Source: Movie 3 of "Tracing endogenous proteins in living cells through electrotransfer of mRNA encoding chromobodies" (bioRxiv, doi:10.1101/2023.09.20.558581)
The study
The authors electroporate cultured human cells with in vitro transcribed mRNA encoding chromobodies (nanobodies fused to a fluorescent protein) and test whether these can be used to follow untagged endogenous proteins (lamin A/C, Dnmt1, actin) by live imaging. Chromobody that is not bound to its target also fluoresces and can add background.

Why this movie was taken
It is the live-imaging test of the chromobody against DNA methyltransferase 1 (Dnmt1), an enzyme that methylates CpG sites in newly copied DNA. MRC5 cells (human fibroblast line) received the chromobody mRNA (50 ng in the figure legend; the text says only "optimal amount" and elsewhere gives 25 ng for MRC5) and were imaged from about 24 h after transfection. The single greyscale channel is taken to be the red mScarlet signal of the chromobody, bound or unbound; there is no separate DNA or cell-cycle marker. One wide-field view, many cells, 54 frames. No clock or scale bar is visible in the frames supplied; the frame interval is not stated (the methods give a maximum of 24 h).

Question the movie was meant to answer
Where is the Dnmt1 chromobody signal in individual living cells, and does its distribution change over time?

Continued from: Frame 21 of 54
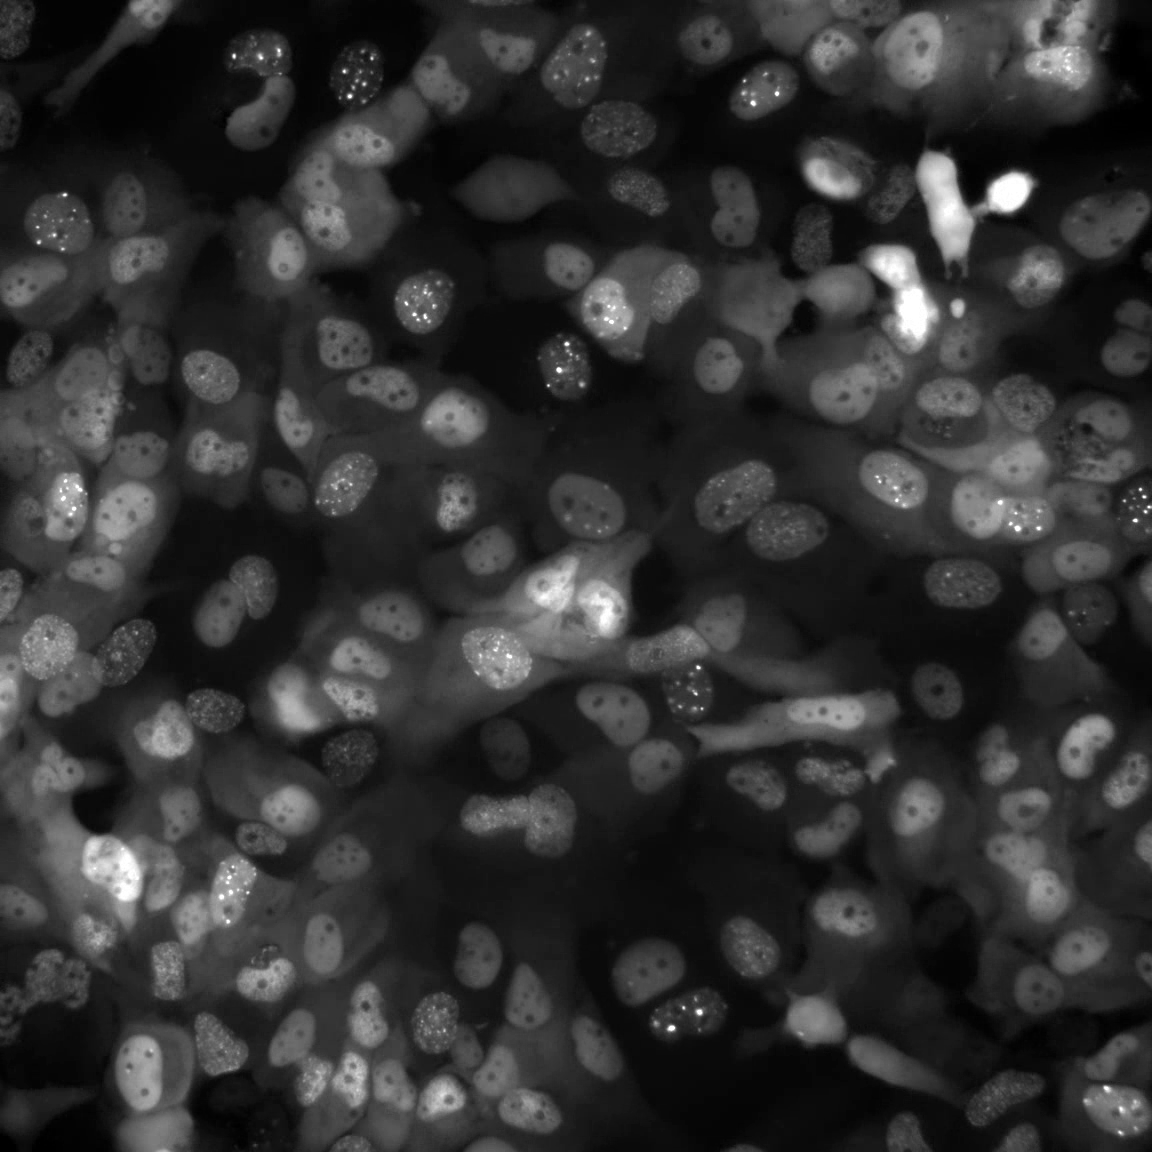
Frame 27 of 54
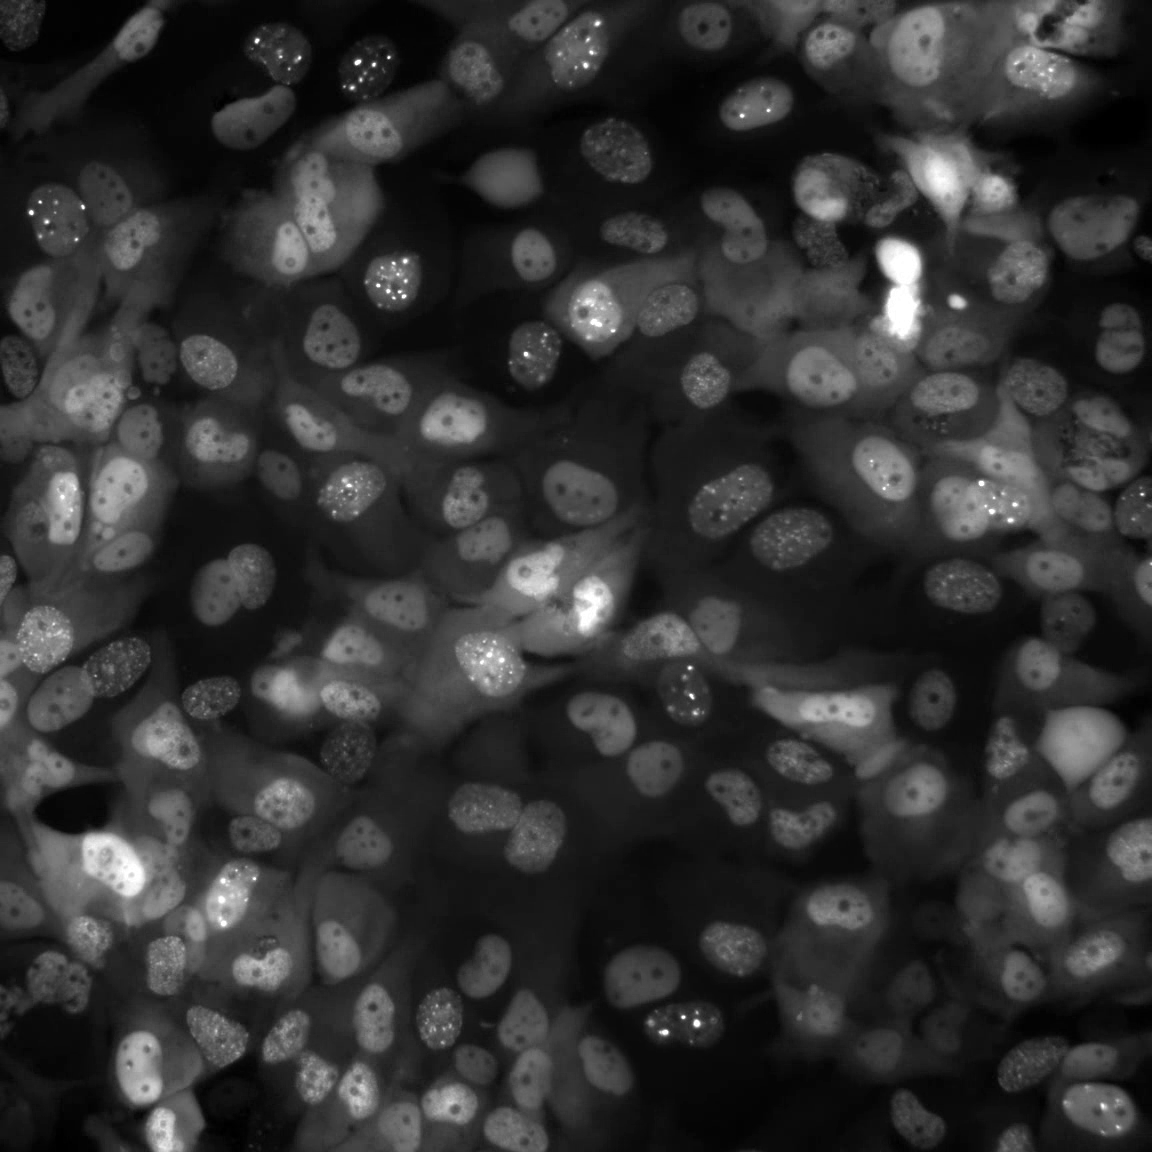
The chromobody now shows each stage of a likely S phase, in different cells. A second nucleus that had been even, with dark nucleoli, stays smooth for most of the interval and then becomes finely speckled within two frames and stays so, while its neighbours look much the same. Dnmt1 is probably being recruited as that cell starts replicating. Other nuclei trade many fine puncta for fewer, larger spots, as expected when replication moves to heterochromatin, and several late-pattern nuclei lose spots until few or none remain. Gain, coarsening and loss in separate cells argue against inert aggregates and simple bleaching.

A bright fibroblast with a kidney-shaped nucleus abruptly loses its nuclear outline and rounds, probably entering mitosis, but has not divided. The dim spindle has rounded up and is undivided eight intervals after its envelope breakdown. A faint dim band across it for much of this time is probably a metaphase plate from which the probe is excluded, so it has reached metaphase rather than stalled before it. The brightest daughters start to respread, and the earliest pair flattens into a thin sheet, still without clear nuclear enrichment.

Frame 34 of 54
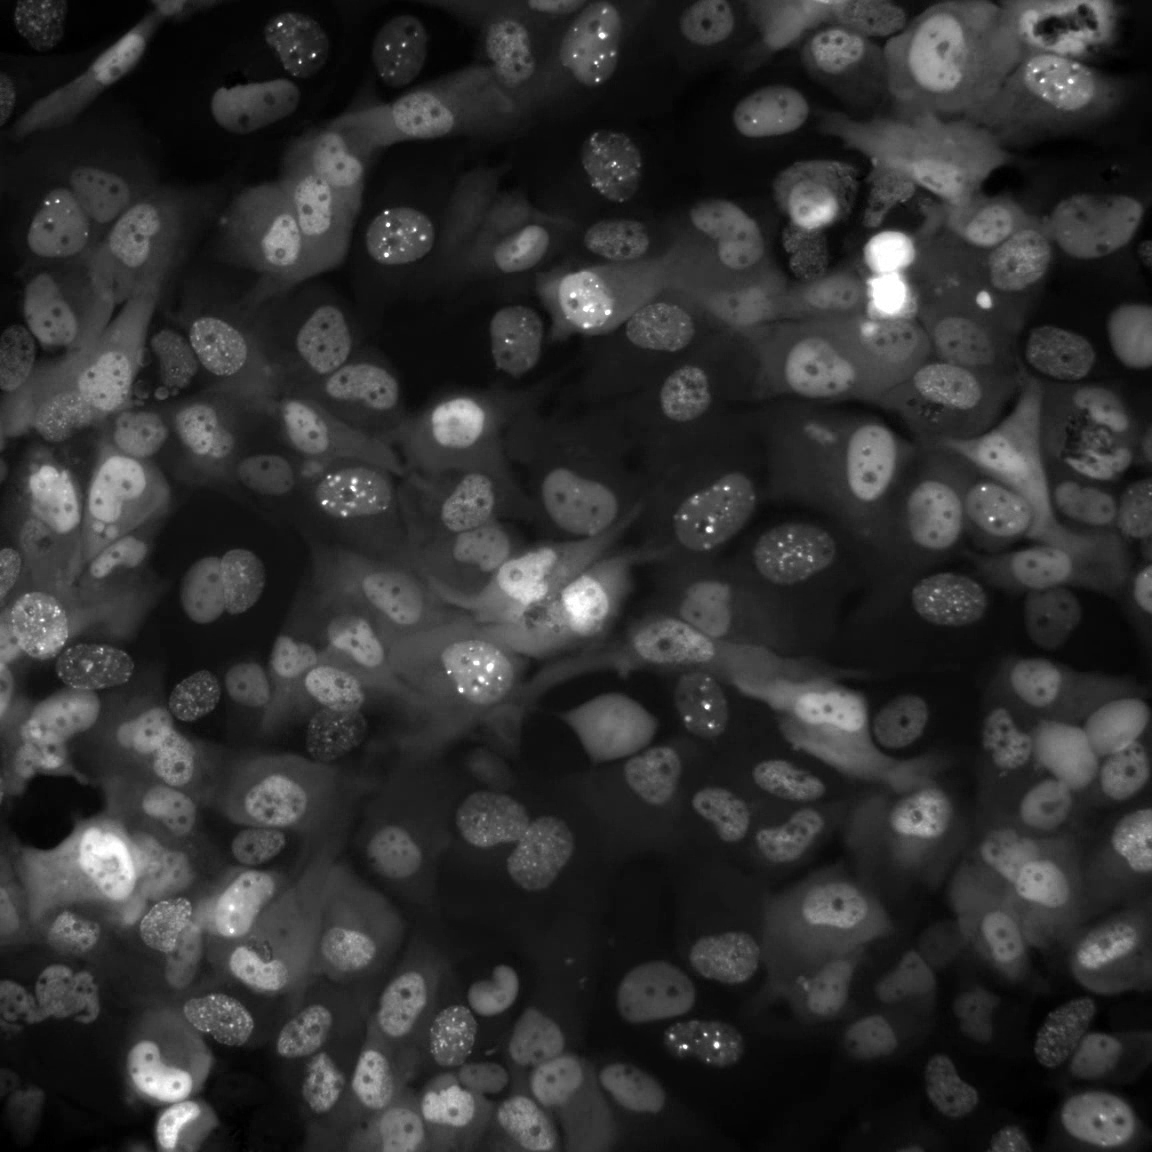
The fibroblasts keep cycling, and single nuclei now go through the late part of the likely S phase. The large nucleus whose fine puncta dominated gathers its Dnmt1 chromobody into a few bright spots, some beside nucleoli, and a bright nucleus elsewhere coarsens similarly, probably as replication moves into perinucleolar and other heterochromatin. A neighbouring spotted nucleus becomes even with dark nucleoli, and several others lose most of their spots, as expected when Dnmt1 is released at the end of S phase. Another smooth nucleus becomes speckled over about three intervals, probably entering S phase.

The dim cell splits in two in the first interval, nine intervals after envelope breakdown, so its mitosis was slow rather than stalled; its daughters then flatten. The bright rounded cell divides seven intervals after breakdown. Two more cells, one with a lobed nucleus, become evenly filled, probably entering mitosis, and neither has visibly divided. Another nucleus becomes rounder and brighter with indistinct nucleoli, perhaps in prophase. The daughters of the brightest division spread, and each now has a nucleus with dark nucleoli brighter than its cytoplasm, so nuclear enrichment is returning. The earliest pair begins to show nuclei too.

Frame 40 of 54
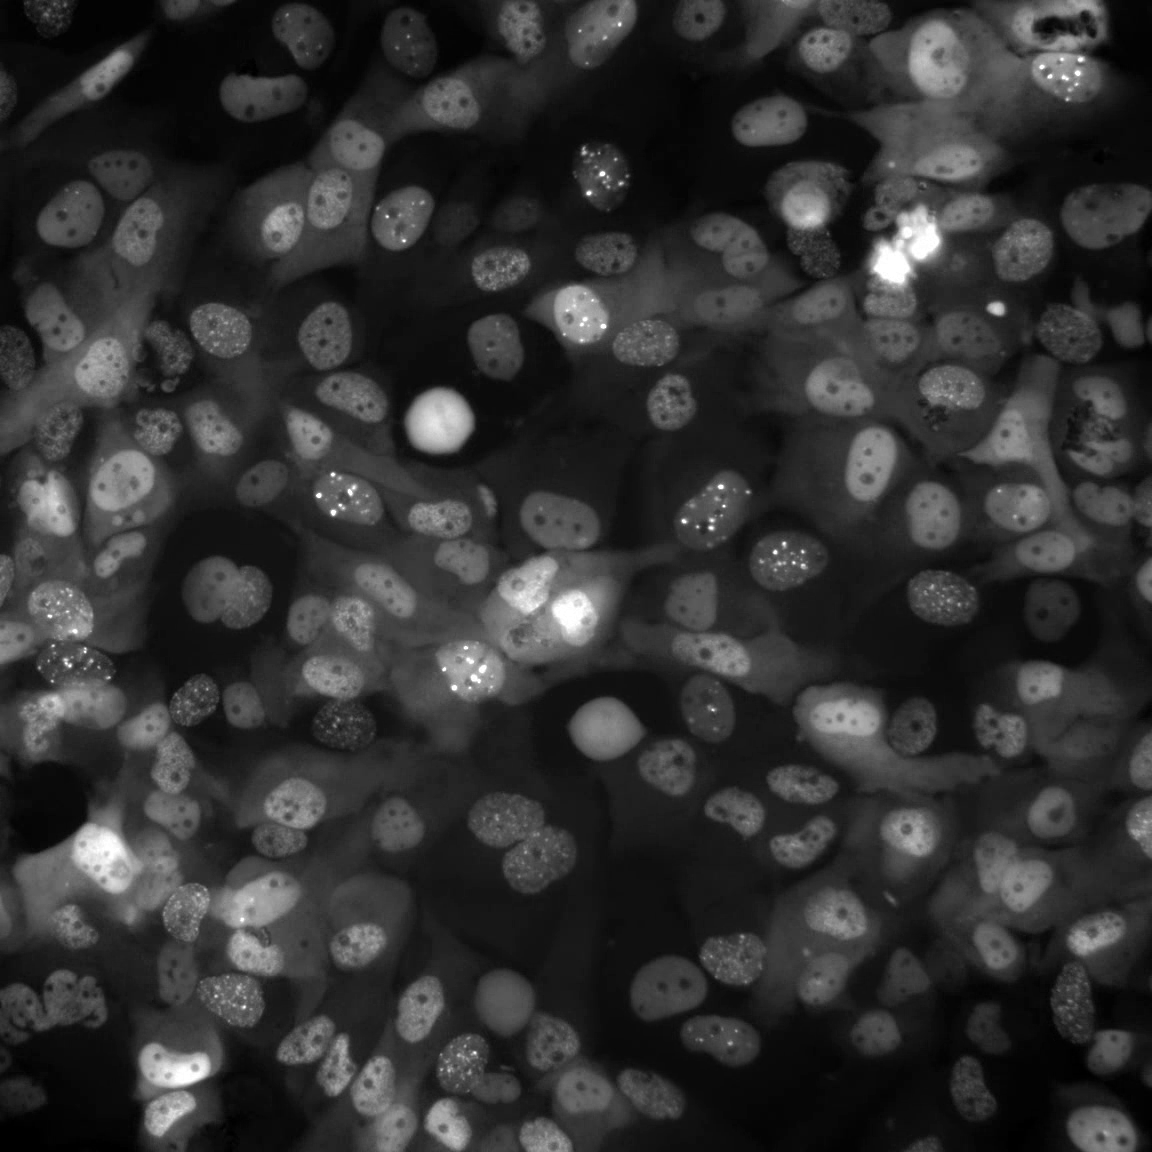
Late S phase appears to be ending in many of these fibroblasts at once. Several nuclei with bright Dnmt1-chromobody spots lose most of them and become nearly even, while others, including a bright late-pattern nucleus, keep theirs. Release from finished heterochromatin therefore remains likelier than bleaching. Another nucleus exchanges fine puncta for fewer, brighter spots, and one even nucleus becomes finely speckled and stays so, probably a new S-phase entry. The earliest daughters now have distinct nuclei, brighter than their cytoplasm.

The rounded, bright nucleus suspected of prophase loses its boundary within one interval; the cell then fills evenly and rounds into a sphere, supporting that reading. A dim cell with a kidney-shaped nucleus does the same, also probably mitotic. The diamond-shaped cell has rounded and is still undivided ten intervals after its envelope breakdown, longer than the seven to nine that two earlier cells took. A dim band crosses it for several frames, as expected if aligned chromosomes exclude the probe, so it seems delayed around metaphase.

The two intensely bright, compact cells turn from smooth bodies into irregular lobes, probably apoptotic blebbing or fragmentation.

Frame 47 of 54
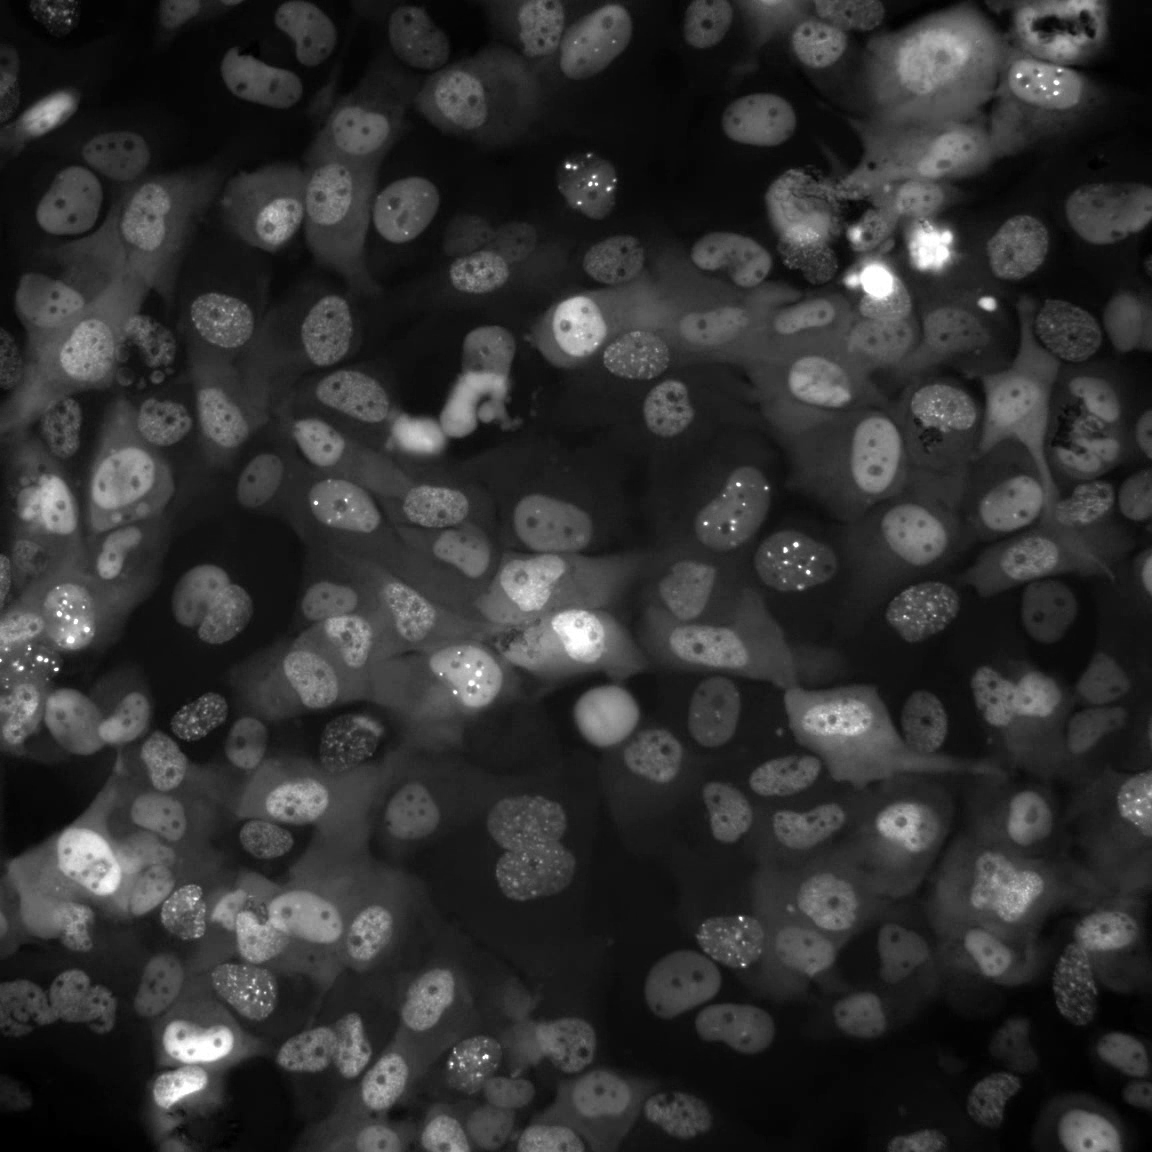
The wave of late-S exits continues. The bright late-pattern nucleus that had kept its Dnmt1-chromobody spots loses them over a few intervals and becomes even around its nucleoli, while two nearby nuclei keep theirs, again arguing for release from finished heterochromatin over bleaching. Several dimmer spotted nuclei also clear, and another nucleus exchanges fine puncta for fewer, larger spots, probably passing into late S phase.

Mitoses differ in length. The dim rounded cell splits about six intervals after its envelope breakdown, although its daughters become too faint to follow. The bright sphere shows a dim bar, probably its metaphase plate, then elongates and splits about eleven intervals after breakdown into one compact and one irregular, blebbing body. This fits division with vigorous blebbing, although death during mitosis is not excluded. The once diamond-shaped cell is still round and undivided after 17 intervals, a marked delay or an arrest.

A large bright fibroblast contracts around a brightening, dented nucleus, whose outline then fades as probe spreads into the cytoplasm, probably prophase passing into envelope breakdown. The daughters of the other bright division regain distinct nuclei. The two intensely bright cells stay lobed or compact among small bodies, consistent with continuing apoptosis.

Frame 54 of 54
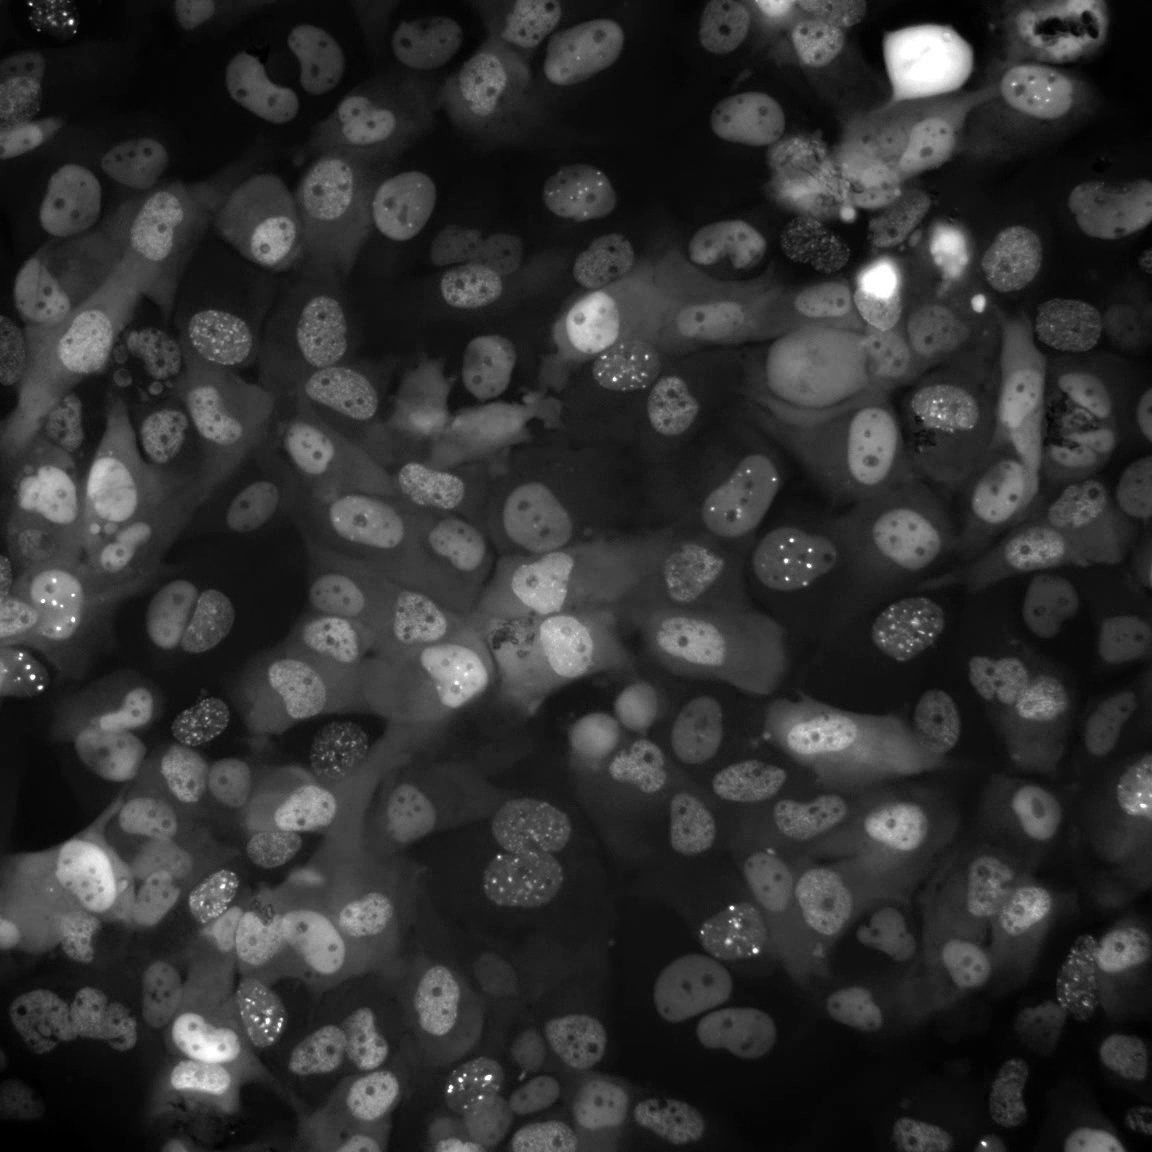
Two slow divisions finish. The once diamond-shaped cell splits into two compact daughters about 20 intervals after its envelope breakdown, so it was delayed rather than arrested. The blebbing bodies from the bright sphere smooth out and spread, so they were probably daughters of a vigorous division rather than a dying cell.

The large bright fibroblast that had begun to lose its nuclear outline fills evenly and rounds. Dark patches gather at its centre and align into a sharp bar, up to about 16% dimmer than the cytoplasm on either side. This is very probably a metaphase plate, and it shows that most chromobody is free in the cytoplasm rather than held on mitotic chromosomes. Another cell's folded nucleus rounds over several intervals, then abruptly loses its outline as the whole cell fills evenly, consistent with envelope breakdown.

In interphase, Dnmt1 chromobody keeps redistributing: a finely speckled nucleus gathers larger spots, some spotted nuclei nearly clear, and one fairly even nucleus becomes speckled, while two central late-pattern nuclei hold several spots. The distribution changes cell by cell in the order expected of replication, although without a replication marker the S-phase assignment remains inferred.

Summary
These fibroblasts translate electroporated mRNA into a fluorescent nanobody that binds their own Dnmt1. In other work, Dnmt1 follows replication, with many fine foci early in S phase and fewer, larger ones at late-replicating heterochromatin. The cells are unsynchronised, and times can be given only in frames. Recording was probably interrupted between frames 14 and 15, where the cells change as much as in six to ten ordinary intervals. By frame 14 one spotted nucleus clears while its neighbour keeps its foci. Smooth nuclei become speckled at about frames 17–20, 25–27, 28–31, 35–36 and 46–49. A large nucleus gathers fine puncta into a few bright spots between frames 21 and 40, and many late-pattern nuclei clear around frames 34–47. Strongly spotted nuclei fall from roughly a quarter near frame 30 to about one in eight at frame 54, although focus sharpens. At mitosis, envelope breakdown probably mixes nuclear and cytoplasmic probe, and a dim bar, probably the metaphase plate, crosses several rounded cells. Cells followed throughout take from 6 to 20 intervals from breakdown to splitting. Two intensely bright cells turn lobed by frame 40, probably dying.

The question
The movie answers it partly: well for the signal, less well for Dnmt1 itself. The chromobody concentrates in interphase nuclei, is low in nucleoli, and is either diffuse or gathered into fine or larger foci. It fills the whole cell at mitosis. The distribution does change within individual cells: foci appear, coarsen and disperse while neighbours do not, which argues against bleaching, defocus or inert aggregates. Overall brightness was equalised between frames, so the movie cannot report total probe, its decay or bleaching. What remains inferred is that foci mark replication, since there is no PCNA or DNA marker, and that all signal reports Dnmt1, since unbound probe also fluoresces. Clearing fits the end of S phase, as endogenous DNMT1 becomes more mobile in G2 (PMC12873607). One central nucleus goes from nearly even at frame 8 through speckled at 18 to a few large spots at 54, but no nucleus was documented from onset through clearing.

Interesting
1. Touching nuclei differ in synchrony. In one central pair both are fairly even early, both are speckled by frame 18 and both stay speckled to frame 54. In another lasting pair one is speckled and one even throughout. The first may share cytoplasm in a binucleate cell, the second may be two cells. Confidence is moderate to high for the patterns, low for the cause. A membrane marker with PCNA would test it.

2. The probe leaves chromosomes at mitosis and returns slowly. Metaphase plates look dimmer than the cytoplasm, although earlier work reported Dnmt1 on mitotic chromosomes (cited in PMC12873607); unbound probe may simply hide a small bound pool. Daughters born at frames 18 and 31 show distinct nuclei only about 11 to 16 intervals later. Early G1 cells may hold little Dnmt1, or thick cytoplasm may mask the nucleus. Confidence is high for the plates, moderate for the timing, low for the cause. Tagged endogenous Dnmt1, a DNA marker and an mScarlet-only control would separate these.

3. Mitotic delay does not simply follow probe load. From envelope breakdown to splitting, a dim cell took about 6 intervals, a bright one 7, another dim one 9, a very bright one 11 and an intermediate one about 20. The brightest divider began during the recording gap, so its duration is unknown. Spindle or chromosome errors are possible. Confidence is moderate for timing, low for cause. Histone and tubulin markers across mRNA doses, with mock-electroporated controls, would test it.

